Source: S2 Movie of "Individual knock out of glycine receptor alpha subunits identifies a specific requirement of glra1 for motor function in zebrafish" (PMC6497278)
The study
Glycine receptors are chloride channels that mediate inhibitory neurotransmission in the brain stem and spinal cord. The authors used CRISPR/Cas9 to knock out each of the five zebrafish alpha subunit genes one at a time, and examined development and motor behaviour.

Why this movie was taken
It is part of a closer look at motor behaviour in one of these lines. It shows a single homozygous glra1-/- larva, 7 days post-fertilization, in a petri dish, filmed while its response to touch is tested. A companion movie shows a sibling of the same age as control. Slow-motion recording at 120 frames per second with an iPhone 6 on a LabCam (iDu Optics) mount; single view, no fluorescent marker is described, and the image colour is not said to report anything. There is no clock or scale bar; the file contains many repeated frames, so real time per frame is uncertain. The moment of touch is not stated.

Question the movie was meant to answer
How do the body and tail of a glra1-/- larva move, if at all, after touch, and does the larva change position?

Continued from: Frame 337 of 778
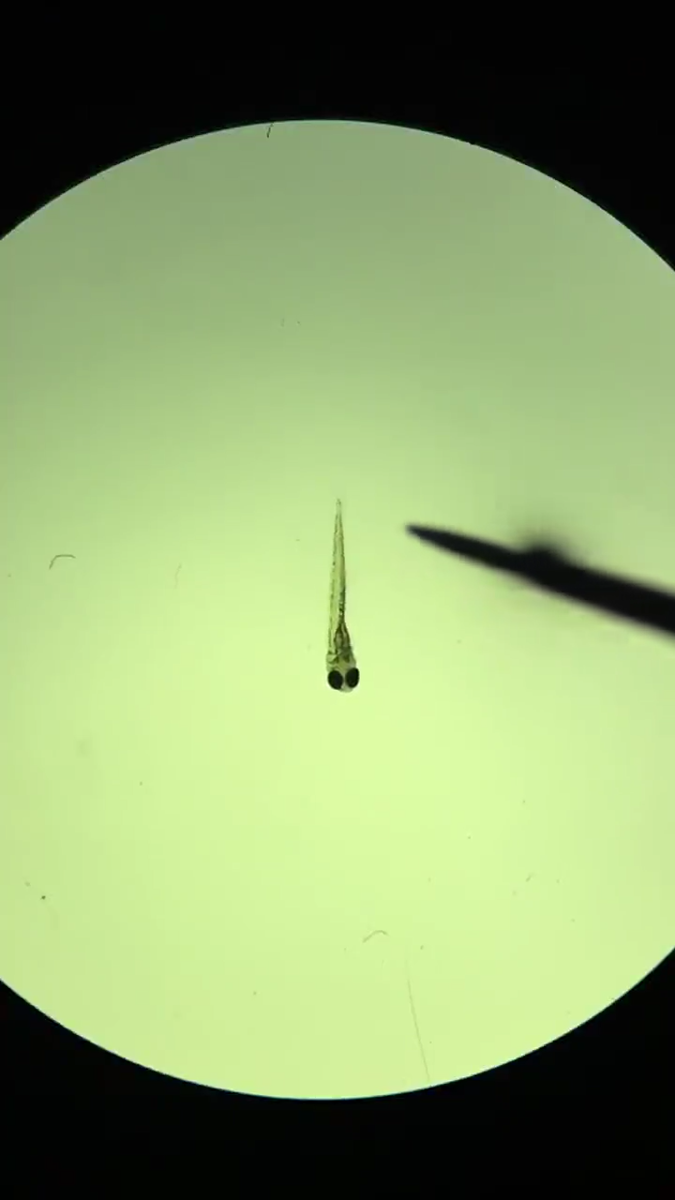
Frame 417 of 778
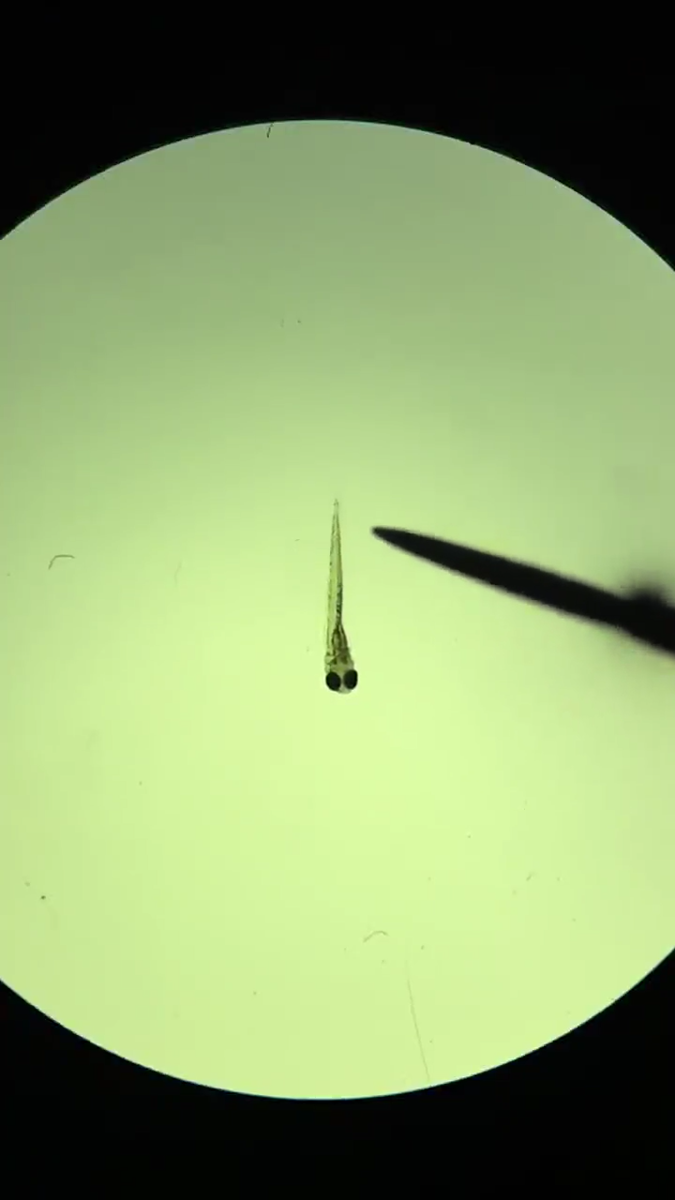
The larva's motor circuit stays silent as the probe comes closer underwater: trunk and tail remain straight at the same length, with no tail beat or shortening. The tip briefly slides toward the tail's end, then returns beside the rear of the tail, halving its gap to about one head-width. The skin is still visibly untouched. The whole fish slides back very slightly, away from the probe and without changing shape, and ends almost exactly where it lay before the probe entered the water. That return fits the fading of the refraction seen at entry better than drift or swimming.

The near flank's lateral line is probably receiving more flow than before, and the near eye has a dark object approaching from behind, yet neither cue evokes a visible startle. Without glra1, the escape circuit therefore still shows no obvious drop in threshold for slow, weak cues, though these may excite it too little to reveal lost inhibition. If the probe keeps closing, tail touch neurons should provide the first strong drive to both sides of the cord.

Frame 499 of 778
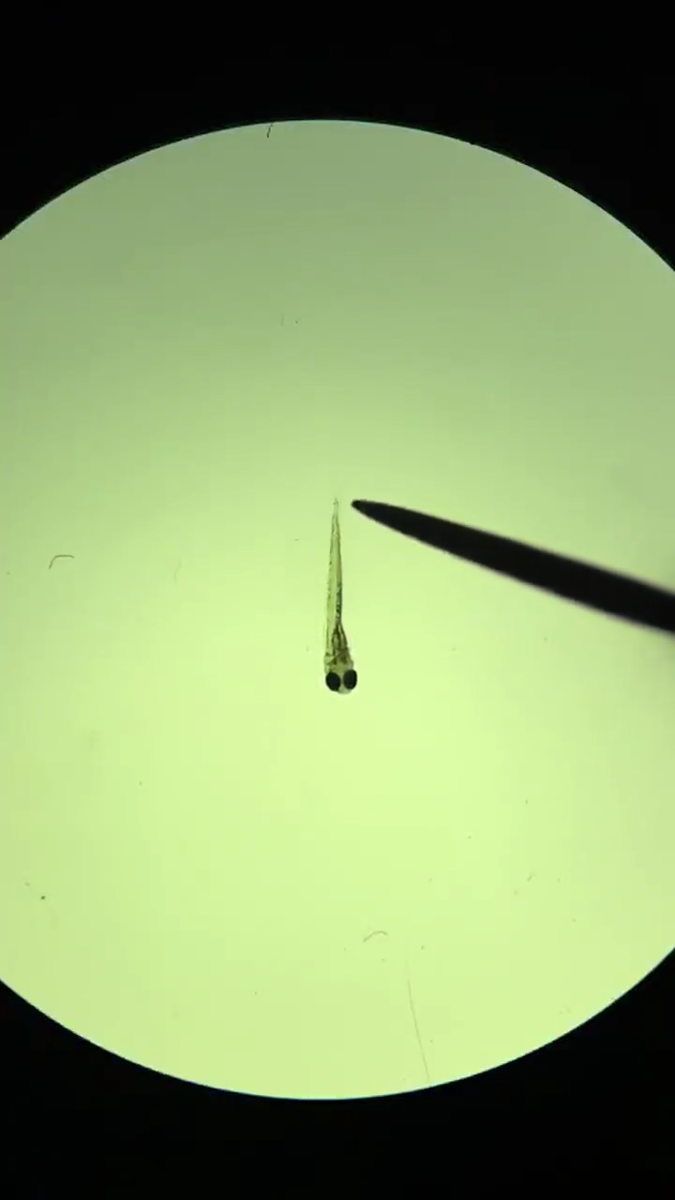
The larva's motor circuit still holds below threshold as the probe advances steadily to the very end of the tail, halving the gap again to about half a head-width. Trunk and tail stay straight at the same length, with no beat or twitch. The fish also holds its place, so the very slight shift I noted earlier did not continue, which fits passive displacement or refraction better than swimming.

In normal larvae, a cluster of lateral line neuromasts sits near the tail tip, so these hair cells are probably now the best placed to sense flow from the probe. The slow advance may move too little water to excite them strongly, so the calm shows only that losing glra1 does not make the fish startle to this weak cue. Touch endings in the tail skin remain visibly uncontacted. If the probe continues, it should reach the tail tip, where somatosensory neurons would drive the cord from its rear end.

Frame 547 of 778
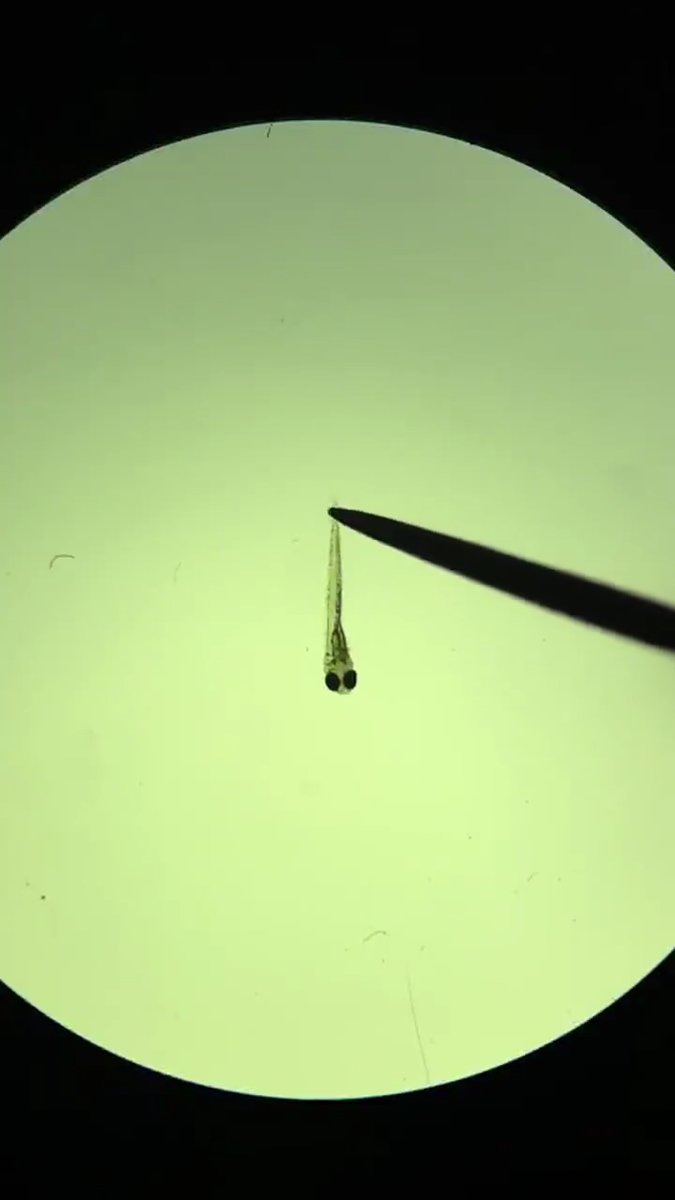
The escape circuit still shows no motor output, even though the probe has reached the larva's tail end and now crosses it. The tip closes the remaining gap, overlaps the tail tip, then slides slightly headward, leaving a trace of tail fin visible beyond it. Trunk and tail stay straight, at the same length and in the same place.

Overlap seen from above is not proof of touch. The thin, flexible tail is not pushed aside, so the probe probably lies over it or presses only lightly, and I cannot yet call this a failed response.

If skin contact has occurred, somatosensory endings in the tail may not have been deformed enough to recruit the cord. In normal larvae, effective touch evokes movement within milliseconds to tens of milliseconds, but the repeated frames prevent a latency measurement here. The unchanged length gives no sign of both flanks contracting together, so the effect of losing glra1 on left-right coordination remains untested.

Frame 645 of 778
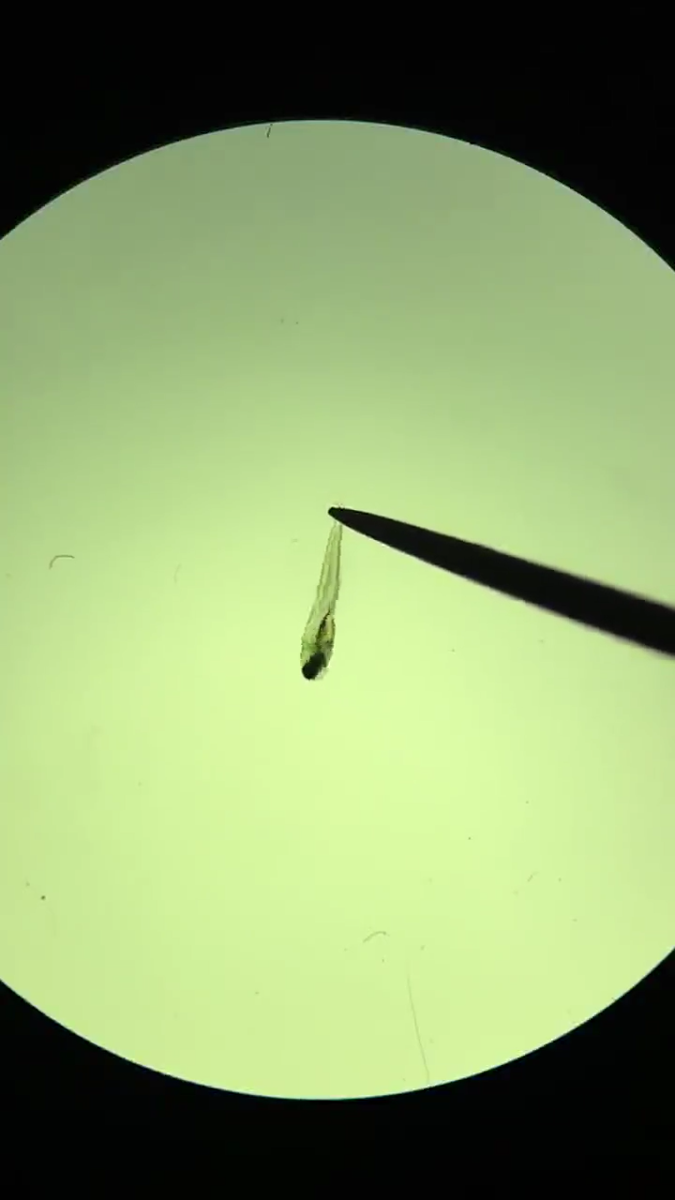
The escape circuit now responds, probably to tail touch, but its output does not carry the larva away. With the probe nearly still across the tail tip, the fish abruptly rolls onto its side, showing one eye and the gut in profile. Its head then swings away from the probe's side, comes back as the trunk bows strongly, convex along the back, with head and tail drawn toward the belly, and swings away again as the trunk straightens. Throughout, the tail end stays at the probe. At the peak of the bow the fish spans about a fifth less than at rest; by the end, just under a tenth less.

With the larva in profile, a bow toward the belly is at least partly dorsoventral, and muscle on both flanks acting together would produce it more readily than one flank alone. That fits failed left-right inhibition: without glra1, tail touch neurons probably drive motor neurons on both sides at once. In zebrafish embryos whose glycine receptors are blocked with strychnine, touch likewise evokes contraction of both flanks that shortens and bends the body (PMC7438329). The bow itself and tilt could account for the shortening here, however, and the tail may be pinned, hindering escape. The roll shows lost upright posture, but cannot separate uneven trunk contraction from pushing by the probe or impaired vestibular control.

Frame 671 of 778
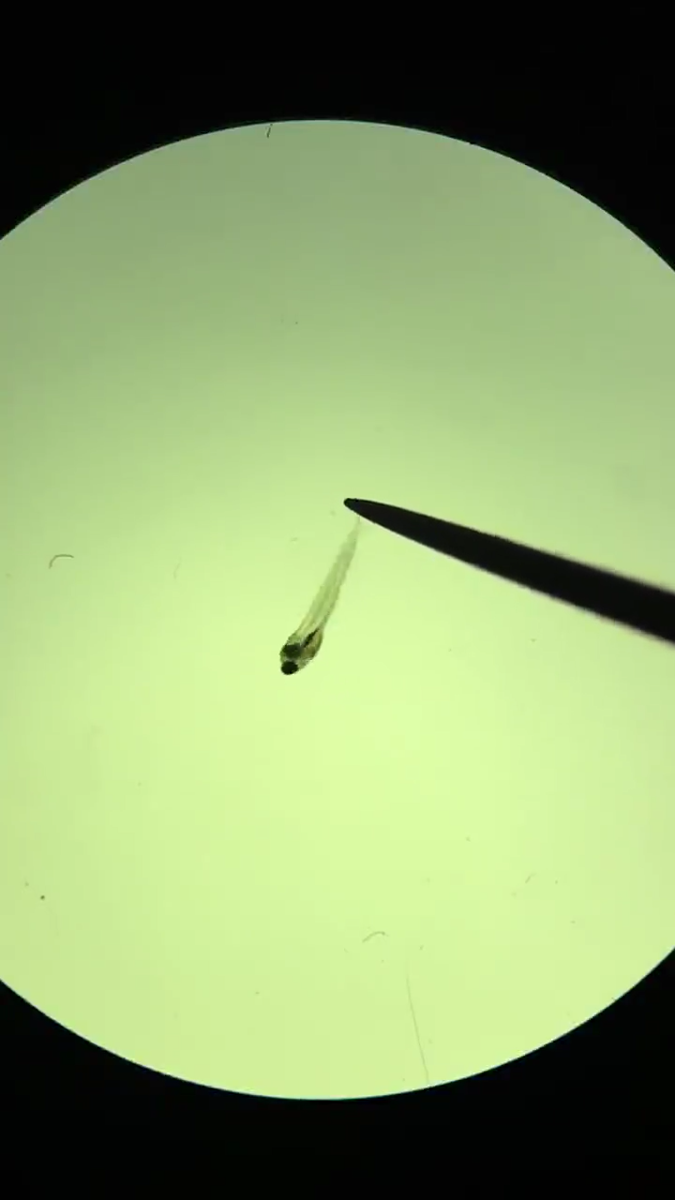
The larva's motor circuit produces its strongest output yet, but the body crumples rather than swims. The fish first rolls back until its two eyes stand well apart, and its trunk kinks sideways into an S. It then drops onto its side again, pulls its tail off the probe and shortens twice, hooking the tail tip at the first and re-extending partly in between. At the second and tighter shortening, with the head turned sharply, it spans just over half of its length at the start of this interval. It then straightens and regains that length, ending partly rolled with both eyes visible and its head displaced by less than a head-width.

The shortening resembles the accordion-like response of bandoneon mutants, whose two flanks contract together after touch (PMC4925712), and fits too little glycinergic current to hold the opposite side silent. It is weaker evidence than it looks. At the tightest moment the tail fin appears edge-on and the two eyes line up along the body, so tail and head are both bent out of the plane of view. In a fish lying on its side, an ordinary sideways bend would point toward or away from the viewer and would also look like shortening. The S, seen with both eyes showing, means that different flanks dominate at different levels, so left-right drive is not simply equal. The quick recovery argues for muscle relaxing as drive fades.

The tail end visibly separates from the probe mid-response, so my earlier idea that pinning hinders escape now looks less likely.

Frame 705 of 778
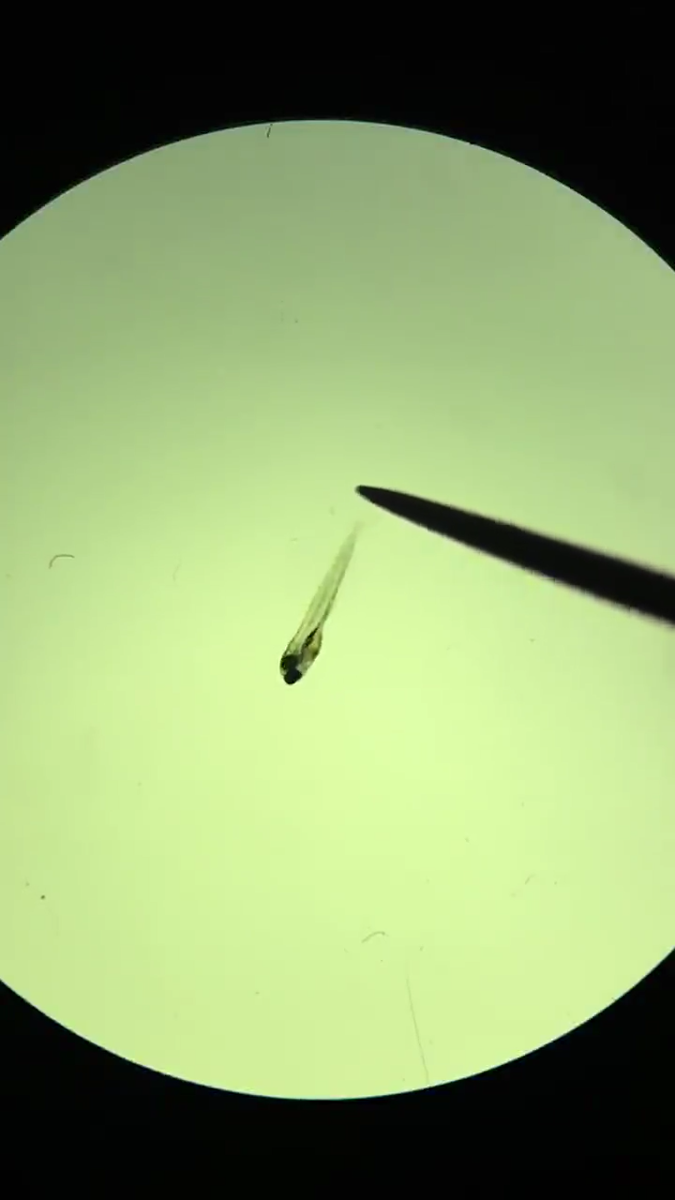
The larva's motor burst has ended, and the escape circuit falls quiet without producing swimming. Early in the interval the head edges slightly further from the probe while the trunk straightens, probably the last of the muscle relaxation, although a small passive glide is possible because the probe hides the tail tip. After that the body holds its length and nearly its place, with no tail beat, second bend or renewed shortening, while the probe draws back and leaves the tail tip visibly free.

The larva is therefore no longer held, yet it does not swim, so the touch has bought it almost no distance. In normal larvae, alternating tail beats usually follow the first escape bend. Their absence fits lost glycinergic left-right alternation, though fatigue or fading drive could also end the response. The quick recovery argues against sustained contraction. The fish stays partly rolled, so upright posture has not returned; impaired vestibular or trunk control is possible, but so is simple passive resting.

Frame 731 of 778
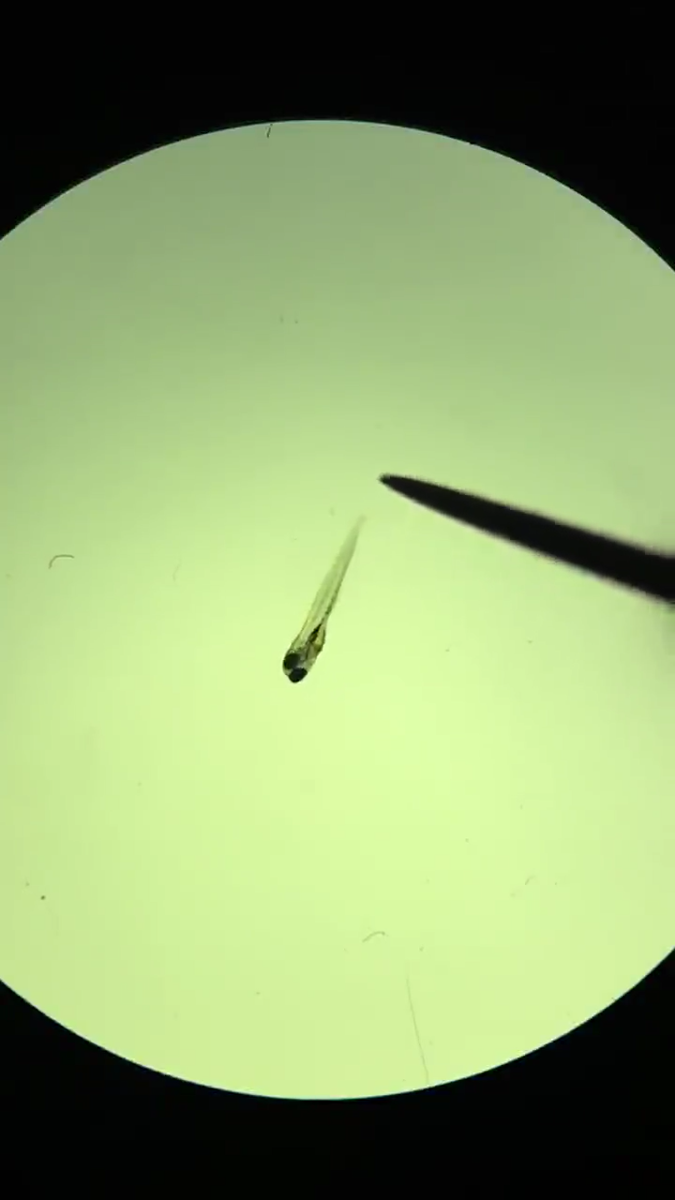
The larva's motor circuit remains quiet after the burst: the trunk and tail stay straight and body length hardly changes, with no tail beat and no renewed shortening as the probe withdraws. The fish shifts only very slightly, tail-first and toward the retreating probe. Swimming would carry it head-first, so this is not escape. A speck beside the tail stays put meanwhile, which rules out a distorted image and argues against a broad flow, but local drag on the tail or slow settling of the body could move it. The touch has still won it almost no distance.

The two eyes separate a little more clearly, so the body has probably rolled slightly back toward upright, though the gut still shows on one side. In normal larvae, vestibular signals drive trunk muscle and fin movements that correct such a tilt. This change is small and coincides with the drift, so it could equally be passive.

The continued stillness supports a brief response to touch, with no sign of repeated spasms. Without glra1, the network still settles once sensory drive ends, perhaps through remaining glycine receptor subunits or GABA; glra3 is among the subunits detected in the larval spinal cord (PMC6130310).

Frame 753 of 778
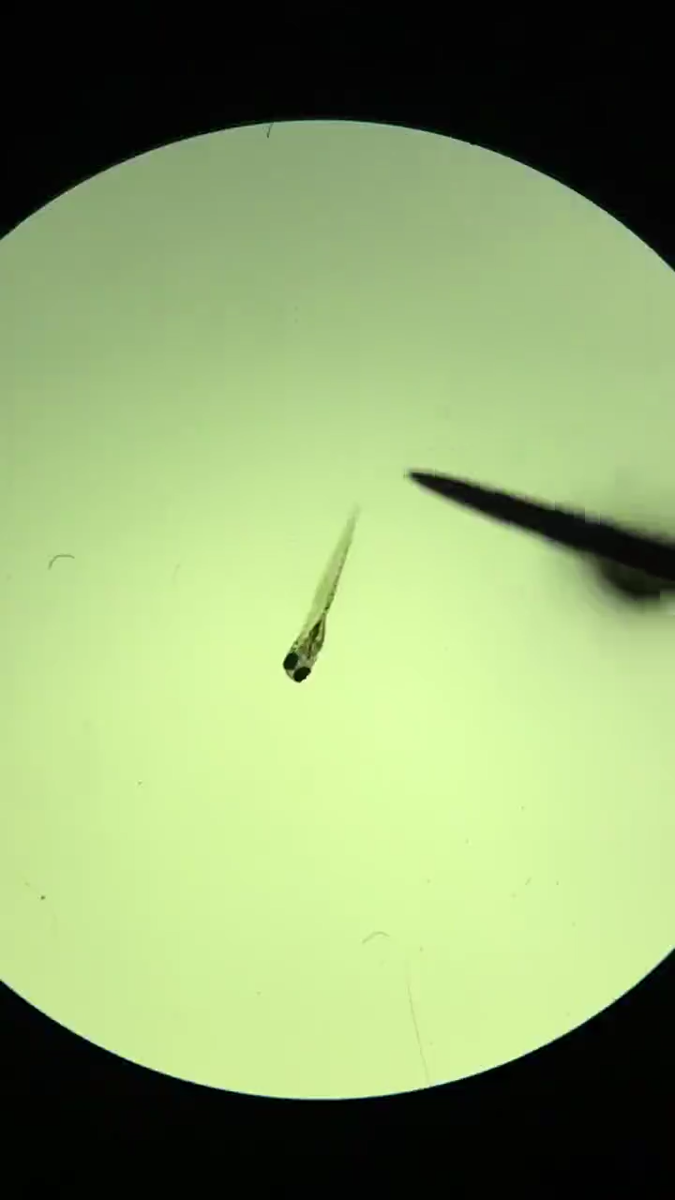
The larva's motor circuit stays silent as the probe backs further away: the trunk and tail remain straight, with no beat, bend or renewed shortening. Late in the interval the tail end swings very slightly while the head stays almost in place, and the eyes separate a little more.

This continues the small roll toward upright, but without a visible body flexure it need not be active righting. The dark halo where the probe meets the water surface reappears and slides along the shaft toward the tip as the probe lifts out. The swing and apparent roll coincide with this, so water movement or refraction through the disturbed surface could produce either one.

Withdrawal thus evokes no visible second response, although it is probably a weak stimulus. The network's quiet fits an intact ability to end a touch-driven burst without glra1, leaving coordination during strong drive as the likelier fault. The larva has still gained almost no distance.

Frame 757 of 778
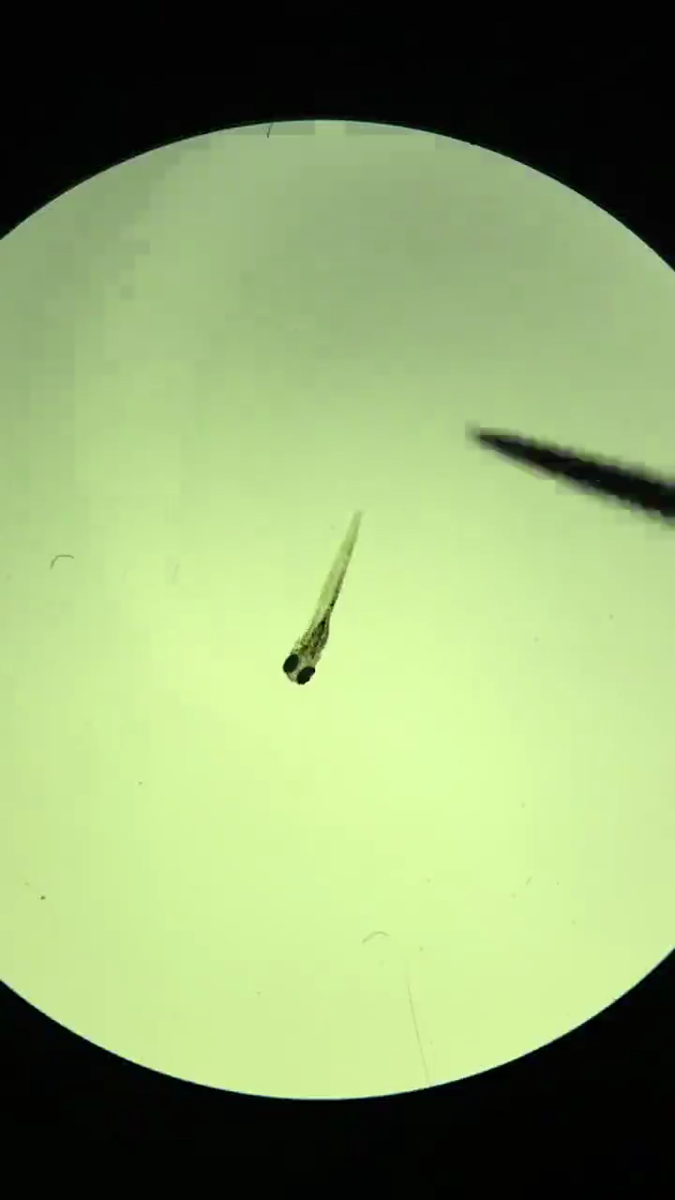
The larva's motor circuit stays silent as the probe leaves the water: trunk and tail remain straight, with no beat, bend or clear shortening. The halo where the shaft crosses the surface slides to the tip and is gone just as the whole fish appears to shift by a small fraction of a head-width. A step this small, without body flexure and timed to the surface letting go of the probe, is better explained by refraction or a small push of water than by muscle.

The eyes now stand about as far apart as they did at rest, so most of the roll left by the touch response has been undone. No trunk flexure accompanies this, so the body may simply be settling passively, or fins too faint to see may be righting it.

The released surface probably sends a brief ripple past the lateral line and ear, yet no startle is visible. As at probe entry, losing glra1 does not make this fish react visibly to such weak cues.

